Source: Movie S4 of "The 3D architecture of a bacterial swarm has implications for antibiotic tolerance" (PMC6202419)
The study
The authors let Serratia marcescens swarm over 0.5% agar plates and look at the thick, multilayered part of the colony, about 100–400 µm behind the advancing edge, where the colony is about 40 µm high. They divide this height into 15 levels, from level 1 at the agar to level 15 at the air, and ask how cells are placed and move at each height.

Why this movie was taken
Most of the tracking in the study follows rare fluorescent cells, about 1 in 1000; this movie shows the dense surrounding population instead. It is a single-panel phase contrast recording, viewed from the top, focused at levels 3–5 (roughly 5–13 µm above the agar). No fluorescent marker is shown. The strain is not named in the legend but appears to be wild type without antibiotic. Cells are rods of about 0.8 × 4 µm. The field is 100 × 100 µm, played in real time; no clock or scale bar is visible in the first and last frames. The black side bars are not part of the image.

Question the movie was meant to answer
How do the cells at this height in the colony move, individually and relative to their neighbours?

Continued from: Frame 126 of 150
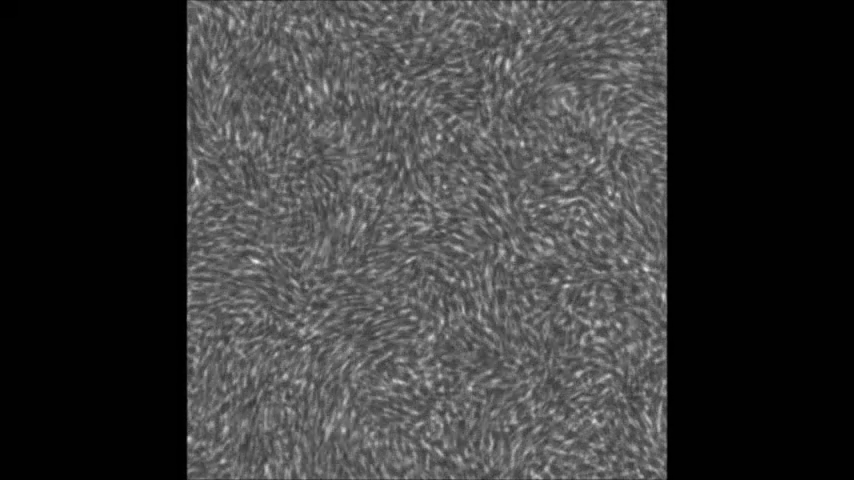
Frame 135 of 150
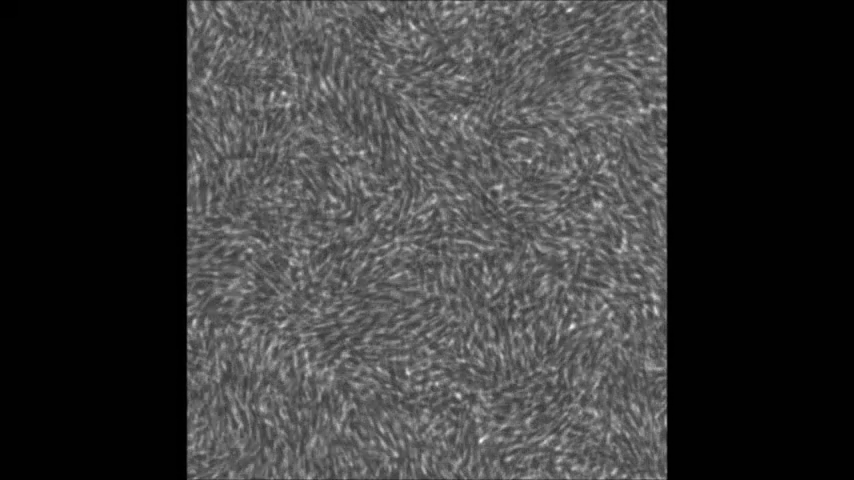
The cells replace a weakly ordered patch with a short-lived arch, then line up much of it along the direction in which they were already moving. In the close-up region, the short, mixed profiles give way by mid-interval to slanting rods, while rods below them bend into nested arcs about 10–15 µm across. The arcs are clearest around mid-interval, then open, leaving more nearly parallel, steep rods across the lower part. The steep column on the inner side loses its distinct edge as this happens.

Throughout, cells near the close-up's centre move upward at about 0.25 µm per movie frame. They begin lying across this flow, at about 50°, and end within roughly 20° of it. Below, the arcs belong to an anticlockwise group whose outer cells rise.

Probably, the flow turns the rods and steric contact holds them parallel once turned, so order arises from disorder through a curved intermediate. Rods arriving from adjacent layers could contribute.

Higher up, steep rods extend progressively into a slanted band about 25–30 µm long, while gently slanted rods near the centre of the field largely keep their axis. Renewal therefore remains local.

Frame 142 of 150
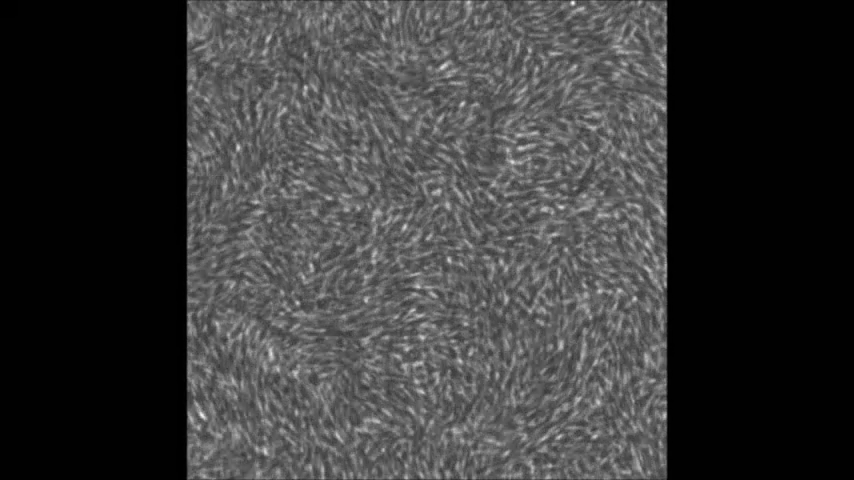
The cells build a broad arch that looks like a vortex but is not one: they are carried up through it and do not circle within it. In the close-up region, slanting rods at the top bend over progressively to join the steep outer rods, forming an arch about 30–35 µm across. Beneath it, a small, loose whorl gives way to flat rods that curve over in parallel with the arch. Late on, these nearly close into an oval, then flatten again at its inner end, while the outer arch remains.

Cells under the arch rise together at about 0.3 µm per movie frame, roughly 50° across their own axes, and rotation about its centre is only a small fraction of this travel. Real circulation lies toward the inner and lower sides, where groups turn anticlockwise beside the rising lane.

Probably, the lane pushes up beneath the rods and bends them over it, while steric contact links groups of similar angle into one arch. On the inner side, oppositely slanted rods still meet the arch abruptly. Rods exchanging between layers could contribute.

Nested axes alone are therefore an unreliable sign of swirling here. Steep rods low on the far side largely persist.

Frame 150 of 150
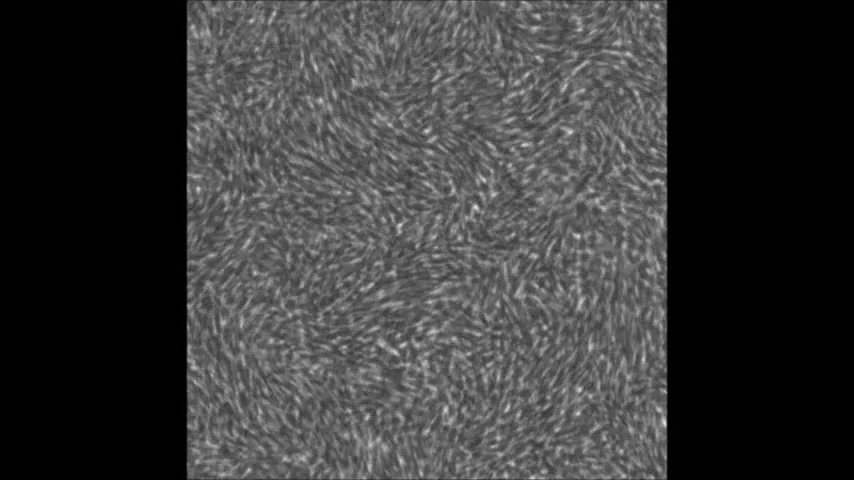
The cells break up the near-closed oval as the rising lane keeps pushing through it. In the close-up region, the oval's flat rods break into shorter rows early on, and by about frame 147 rods around its former place splay into a radial pattern, the sharpest in the movie, which then weakens. The cells still move upward together at about 0.3 µm per movie frame, with no net inflow or outflow. Meanwhile, the oblique rods that had met the oval abruptly line up as a band that finally rounds over into steep, oppositely slanted rods. Higher up, toward the outer side, nested arcs about 20 µm across end as a distinct arch.

Probably, flow across the rods splays and separates them, while steric contact gathers them into neighbouring groups; exchange between layers could contribute.

Overall, the cells move collectively as swirls and lanes within a persistently packed layer: neighbours travel together, and groups about 25–30 µm apart tend to move oppositely. Vortices last about 20–30 frames, a few far longer, and outlive most alignments. The swirling is therefore observed, although long paths of single cells still need sparse labelled cells.

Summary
Serratia marcescens rods swarm as a packed, self-driven fluid. From other work, flagella propel each cell and stir the shared liquid, while collisions align neighbours. Here, 5–13 µm above the agar, the cells fill the plane throughout and move collectively in swirls and lanes. Times are frame numbers because no clock is shown, and one frame in three repeats the one before.

Neighbours typically travel together at about 0.27 µm per movie frame (about 8 µm/s if the file plays at 30 frames per second, an assumption). Clockwise and anticlockwise vortices lie side by side, several at any moment. One below the close-up turns anticlockwise from frame 1 to about 63, and its rods form a flattened oval around 52–55. A flat band lying between two vortices persists to frame 63, then bends by 72 as cells surge through it. A clockwise vortex turns from about frame 76; its cells circle with mixed axes until the rods line up as a whorl, clearest near 112. The broad near-oval around 142 does not rotate: cells rise through it and break it up by 150. Probably, flow bends and turns alignments that contact holds together.

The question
The movie answers much of the question for the population. Cells move with their neighbours: patterns about one cell long travel within about 9° of the local flow (median), and fewer than 1% go against it. Motion is correlated over roughly 15 µm and tends to be opposite at 25–30 µm, with little overall drift, as expected for neighbouring vortices. Frames 28–40, 48–63 and 76–112 show this best. Vortices commonly last 20–30 frames, a few over 60, and even those turn only about a third to half a revolution. The layer is therefore neither jammed, nor one drifting sheet, nor a set of independent swimmers.

Individual motion is only partly answered. Cell-sized patterns can be followed for just a few exposures, over which their paths are fairly straight, so whole-cell trajectories, turning statistics and movement between levels remain unknown. This movie also offers no comparison with other heights.

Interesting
1. Rods often travel obliquely to their own axes, at a median of about 34° (45° would mean no relation), and crossed bands persist. Flow carrying rods sideways is the likeliest reason, though overlying layers may blur axis and motion. Confidence is high that the two differ locally, lower on the cause. Tracking single labelled cells with both axis and velocity would test it.

2. Motion outlives alignment: velocities stay correlated for about 27 frames and axes for about 15. Rods also tend, weakly, to rotate in the same sense as the local flow, and the whorl near frame 112 formed in a vortex already turning since about 76. Flow may thus write the alignment, while aligned thrust feeds the flow. Confidence is moderate. Briefly slowing the flagella and comparing how axes and flow decay would separate them.

3. Rods briefly form radial patches (near frames 18, 106, 121 and 147) without measurable convergence or divergence. Vertical escape there is therefore unsupported, although tilt cannot be excluded. In Bacillus subtilis swarms, layers are strongly coupled and some orientation defects draw in a little flow (PMC11135144). Fast confocal stacks around such patches would test whether cells change level.

